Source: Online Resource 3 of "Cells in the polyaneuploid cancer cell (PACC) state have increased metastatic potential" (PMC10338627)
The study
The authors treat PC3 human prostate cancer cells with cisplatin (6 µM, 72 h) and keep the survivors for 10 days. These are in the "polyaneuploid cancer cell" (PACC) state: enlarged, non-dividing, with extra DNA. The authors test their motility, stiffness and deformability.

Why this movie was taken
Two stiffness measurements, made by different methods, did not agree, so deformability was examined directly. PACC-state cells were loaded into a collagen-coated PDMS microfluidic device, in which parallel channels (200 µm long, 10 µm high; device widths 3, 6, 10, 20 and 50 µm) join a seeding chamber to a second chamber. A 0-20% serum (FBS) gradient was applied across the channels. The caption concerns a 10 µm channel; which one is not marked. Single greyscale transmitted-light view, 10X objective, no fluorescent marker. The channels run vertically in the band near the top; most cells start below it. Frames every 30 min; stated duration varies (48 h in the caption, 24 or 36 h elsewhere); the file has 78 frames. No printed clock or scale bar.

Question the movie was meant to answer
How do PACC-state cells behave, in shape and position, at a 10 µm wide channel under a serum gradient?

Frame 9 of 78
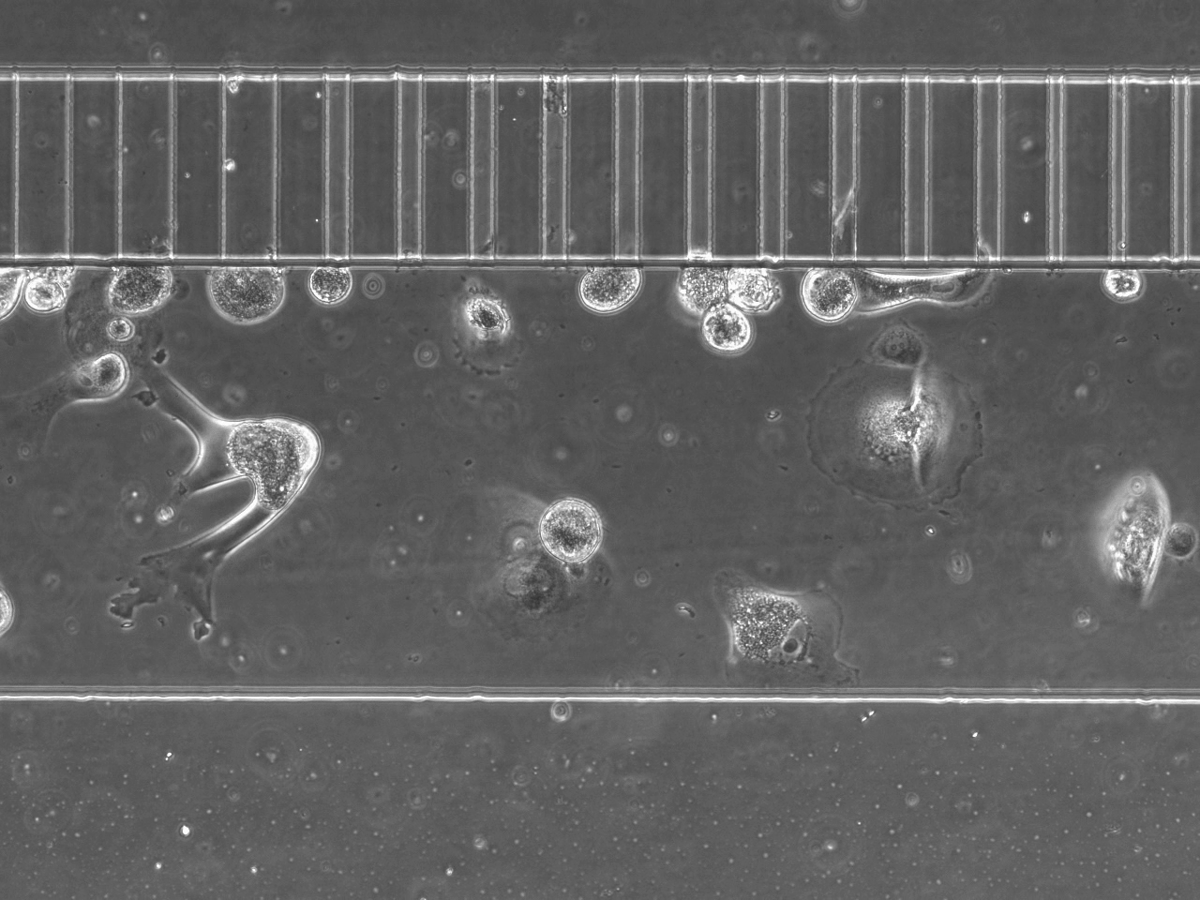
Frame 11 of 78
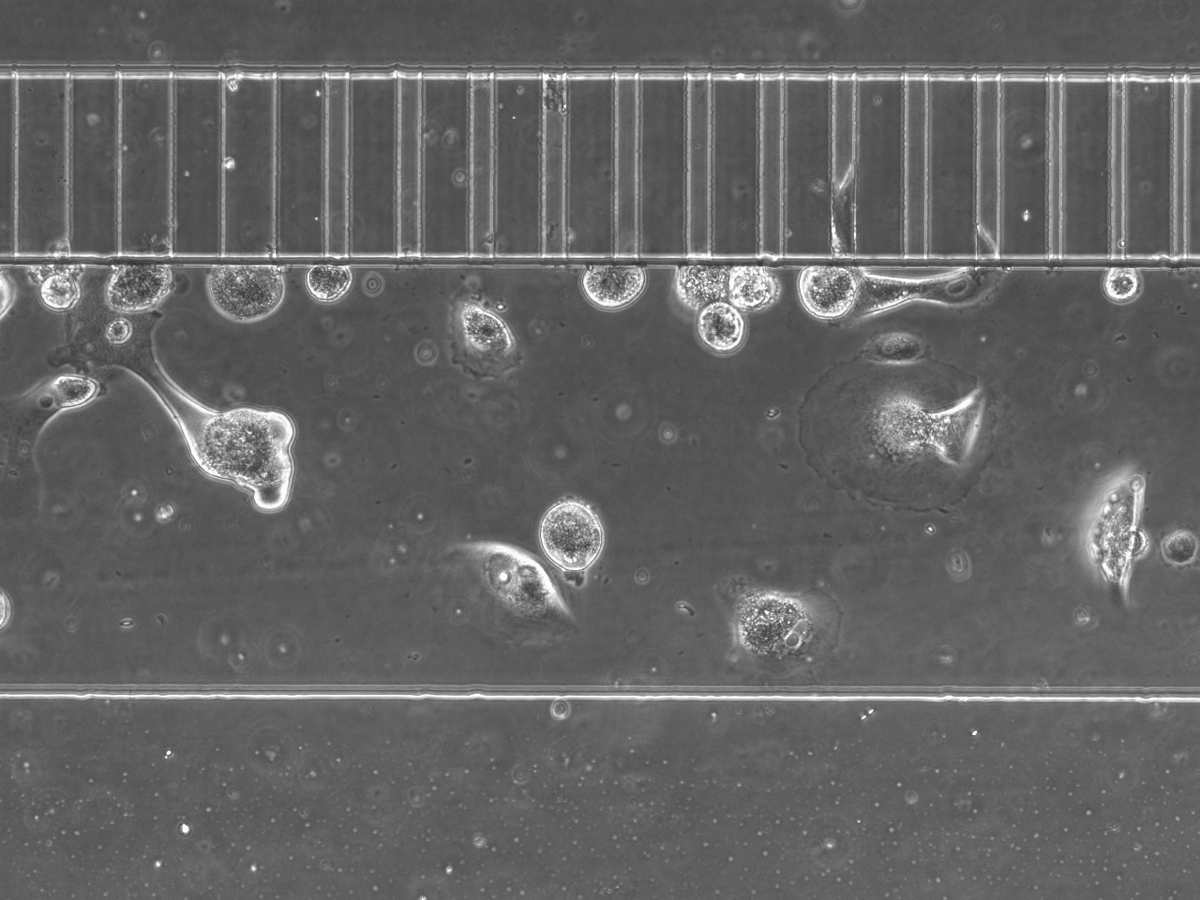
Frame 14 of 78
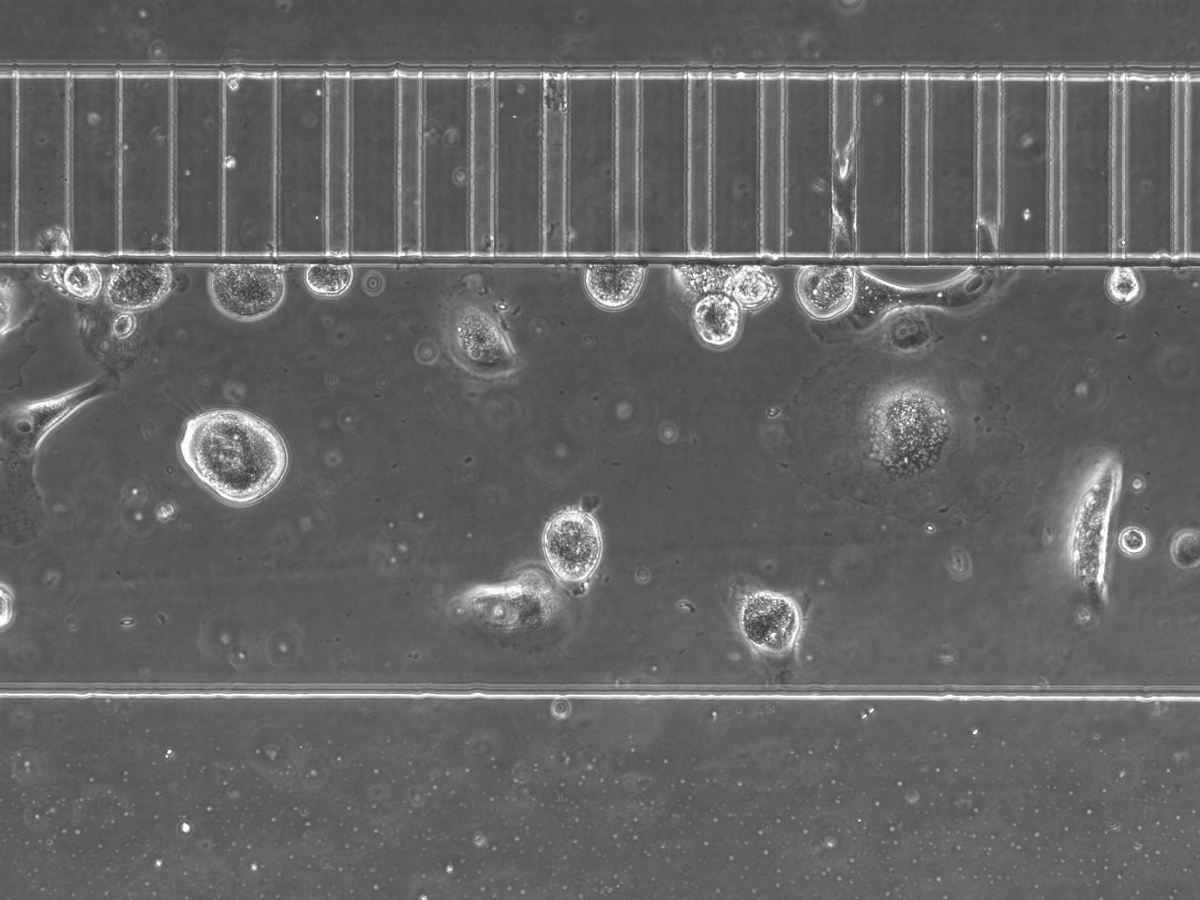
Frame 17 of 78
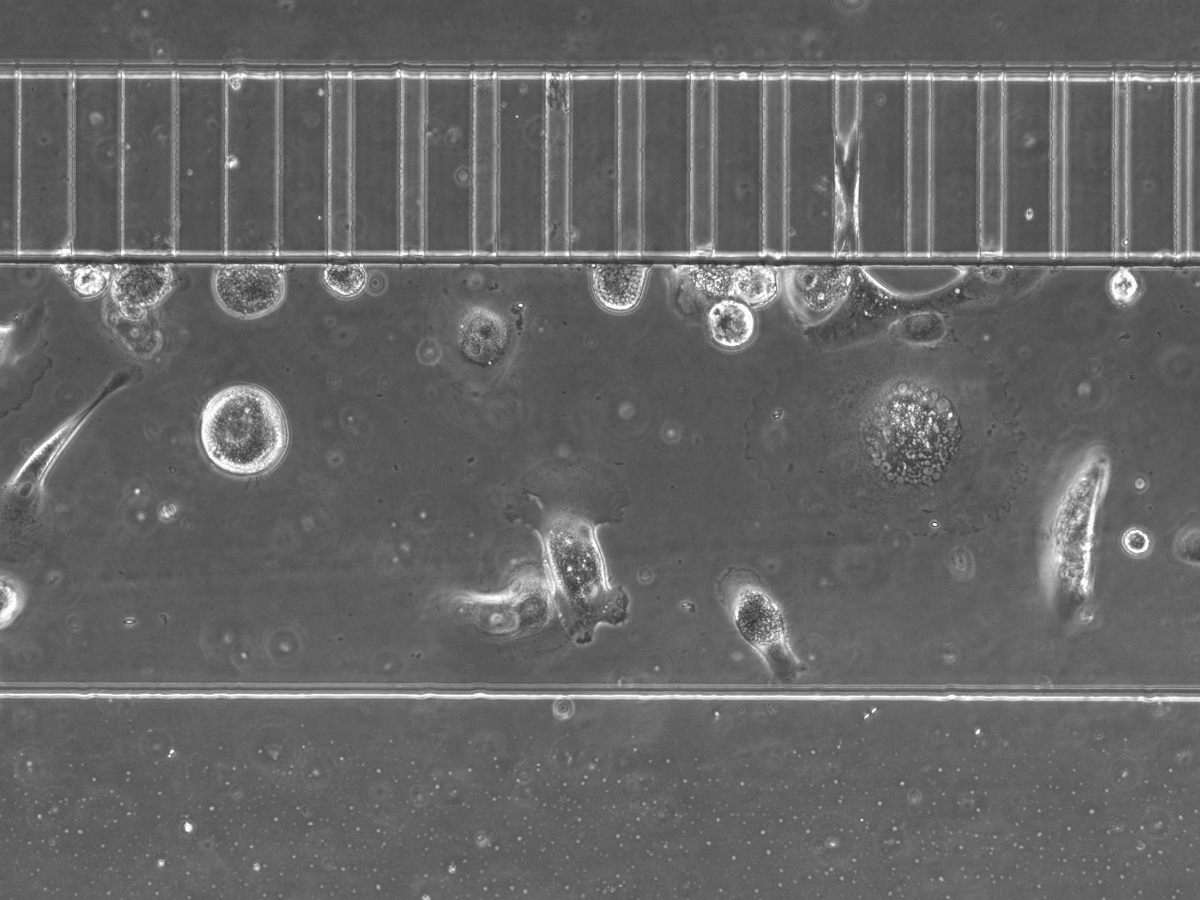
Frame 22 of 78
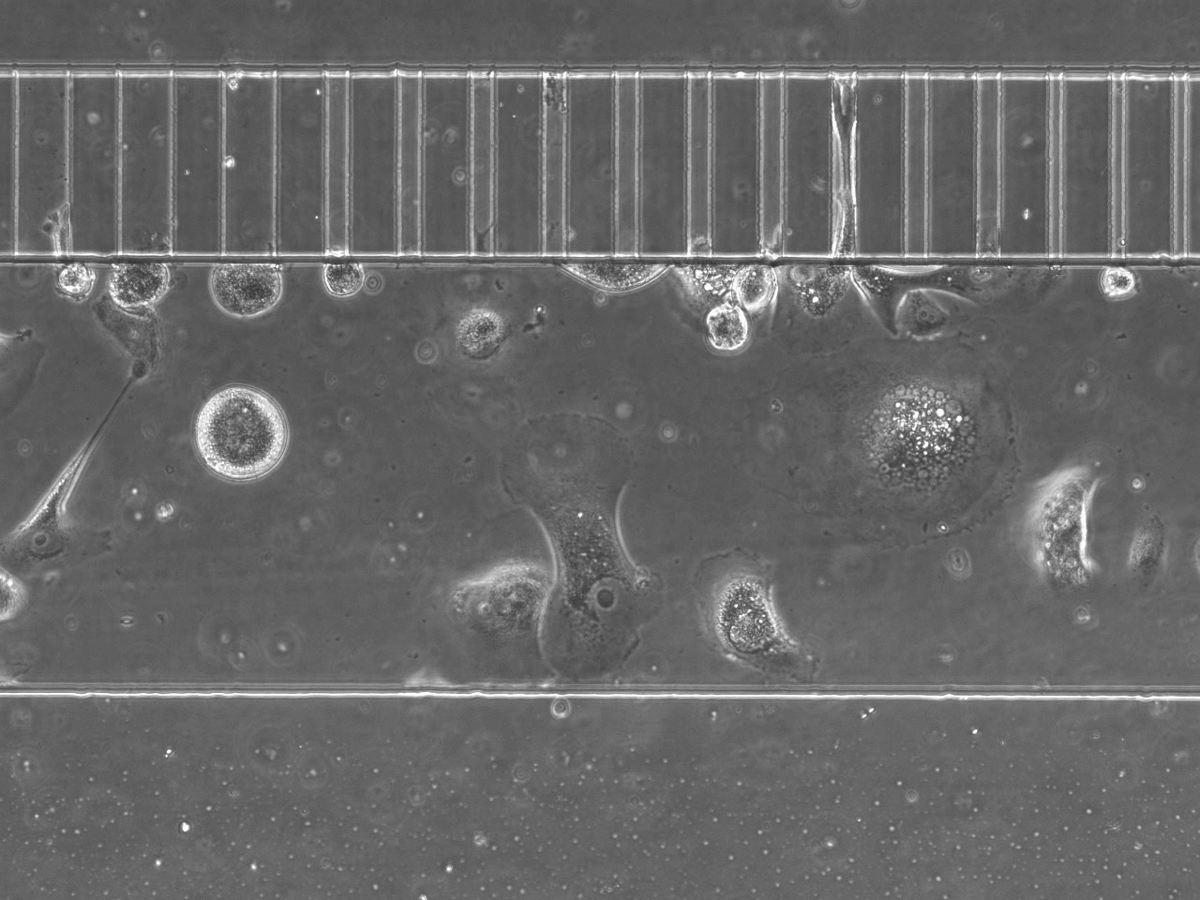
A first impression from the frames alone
A process crosses, loses its seeding-side attachment and leaves a separate living piece beyond the channel. Seen: the process lengthens through the channel, reaches the far end by about frame 22, spreads beyond the exit, then its near end frees at about frame 56. It retracts as a teardrop, leaves the channel by frame 64, rounds to roughly 35-40 µm and ruffles again at the end. Large granular bodies remain at the mouths. Inference: it is either a small cell releasing a very long tail or cytoplasm torn from a giant cell. If it is a fragment, transit assays that count objects beyond the channel would overestimate passage of whole cells, and shed motile material could be a product of confinement.

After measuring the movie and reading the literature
Did a cell or a torn-off piece cross?
In a drug-treated cancer culture, one strand spanning a narrow channel came loose from the loading side and crawled away as a living body on the far side; without a nuclear label we cannot tell whether this body, which the paper shows as a cell that crossed, is a whole cell or a piece of one.

Whether the body that reached the far side of this channel has a nucleus cannot be tested here, because nothing is labelled. What follows concerns one event.

The event is real. A thin sheet enters one channel at frames 5-6, reaches the far end at about frames 21-24 and ruffles beyond it from frames 25-27. A strand then spans the channel for some 15 h. Between frames 55 and 56 its seeding-side end frees; it rounds into a teardrop, shortens steadily and is out by frames 60-61. The far body crawls, gathers into a granular oval roughly 30-40 µm long and ruffles again, alive to the end about 9 h later. Drift and splicing do not explain it.

Where did it come from? Two large cells border the mouth beforehand, one rounded and one flat; no small cell is seen entering. The sheet appears where the flat cell touches the mouth. The flat cell stays drawn to a point there until about frames 48-52. Its ring-shaped nucleolus is on the seeding side in the frames sampled up to 64. That slightly favours a torn-off arm, about 45%. Continuity between cell and strand is inferred.

Much speaks against it. The far body is as large as an ordinary parental cell by eye. A dark zone in the strand at frames 39-46 could be a squeezed nucleus. A third nearby cell is lost from view at frames 33-37, so one of three nearby nuclei is unaccounted for. Two bodies seem to share the lower channel for a while. A small whole cell with a long tail is almost as likely, about 42%.

The paper's other channel movie repeats the separation once: a neck breaks between frames 29 and 30 and one body leaves while another remains. Those may be two cells. No untreated cells were filmed in channels, so a link to drug treatment is untested.

The paper's Fig. 4c uses this same object as its example of passage through a "10 µm" channel; the passages read do not discuss the detachment. By the 200 µm length, the channel is about 21 µm wide.

Motile bodies without nuclei are known in confined neutrophils and a migrating worm cell. A fragment here would be a new case of a known kind; a nuclear label would settle it.

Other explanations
Whole small cell with a long tail, about 42%. For: size of the far body, sustained polarity and ruffling for 9 h; dark zone at frames 39-46 could be its nucleus; retraction of a trailing tail is ordinary; Methods describe size filtering for bulk assays, so small non-PACC cells could have been loaded. An X-shaped border at frames 16-18 and the granular tongue beside the strand at frames 22-44 suggest two bodies sharing the lower channel, a leader and a follower. Against: no small cell is visible at the mouth before entry; it would have had to lie hidden under the rounded cell.

Multinucleate giant cell that split, each part keeping a nucleus, about 11%. For: such cells can be multinucleate (established knowledge); movie 4's separation leaves substantial bodies on both sides. Against: one nucleolus ring is seen in the flat cell.

Artefact (splice, drift, focus), about 2%: registration is stable and the strand is followed frame by frame.

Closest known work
NEAREST OPENED: PMC13419584 (preprint, passages): anuclear neutrophil cytoplasts in lung capillaries, more motile than nucleated cells. Same: confinement linked to living, motile bodies lacking nuclei. Differs: neutrophils in vivo, nuclear label used, nuclear loss linked to PAD activity and not to tearing of an arm. What would be left as new: the same outcome in a drug-induced giant cancer cell by tearing in a channel, which is unproven here.

PMC10338627 (source, opened in passages): same event, read as PACC passage.

PMC10723291 (preprint, passages): a C. elegans leader cell fragments while migrating; the piece without a nucleus can still lead. Differs: Rac-pathway loss in a developing gonad.

PMC12410839 (passages): cancer cells dissociating from strands in microchannels. Same: separation during channel migration. Differs: whole cells leaving a group.

PMC4892380 (tumour cytoplasts in lung, recalled from memory): not in the open collection, so only a lead.

PMC6085392 (abstract opening only): polyploid giant cancer cells, stiffness and migratory persistence.

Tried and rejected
Automatic front tracking failed (it returned the channel edge in every frame), so entry and arrival are read from image strips and the kymograph. Segmentation of the far body depends on threshold and merges halo. Parental cells touch in clusters and could not be measured singly, so the size comparison is by eye. The granular tongue's return to the mouth was rejected as proof that the strand's nucleus stayed, because the tongue most likely belongs to the neighbouring granular cell. The missing nucleolus in the far body was rejected as proof that it lacks a nucleus. Movie 4 was rejected as a second fragment; it may be two cells.

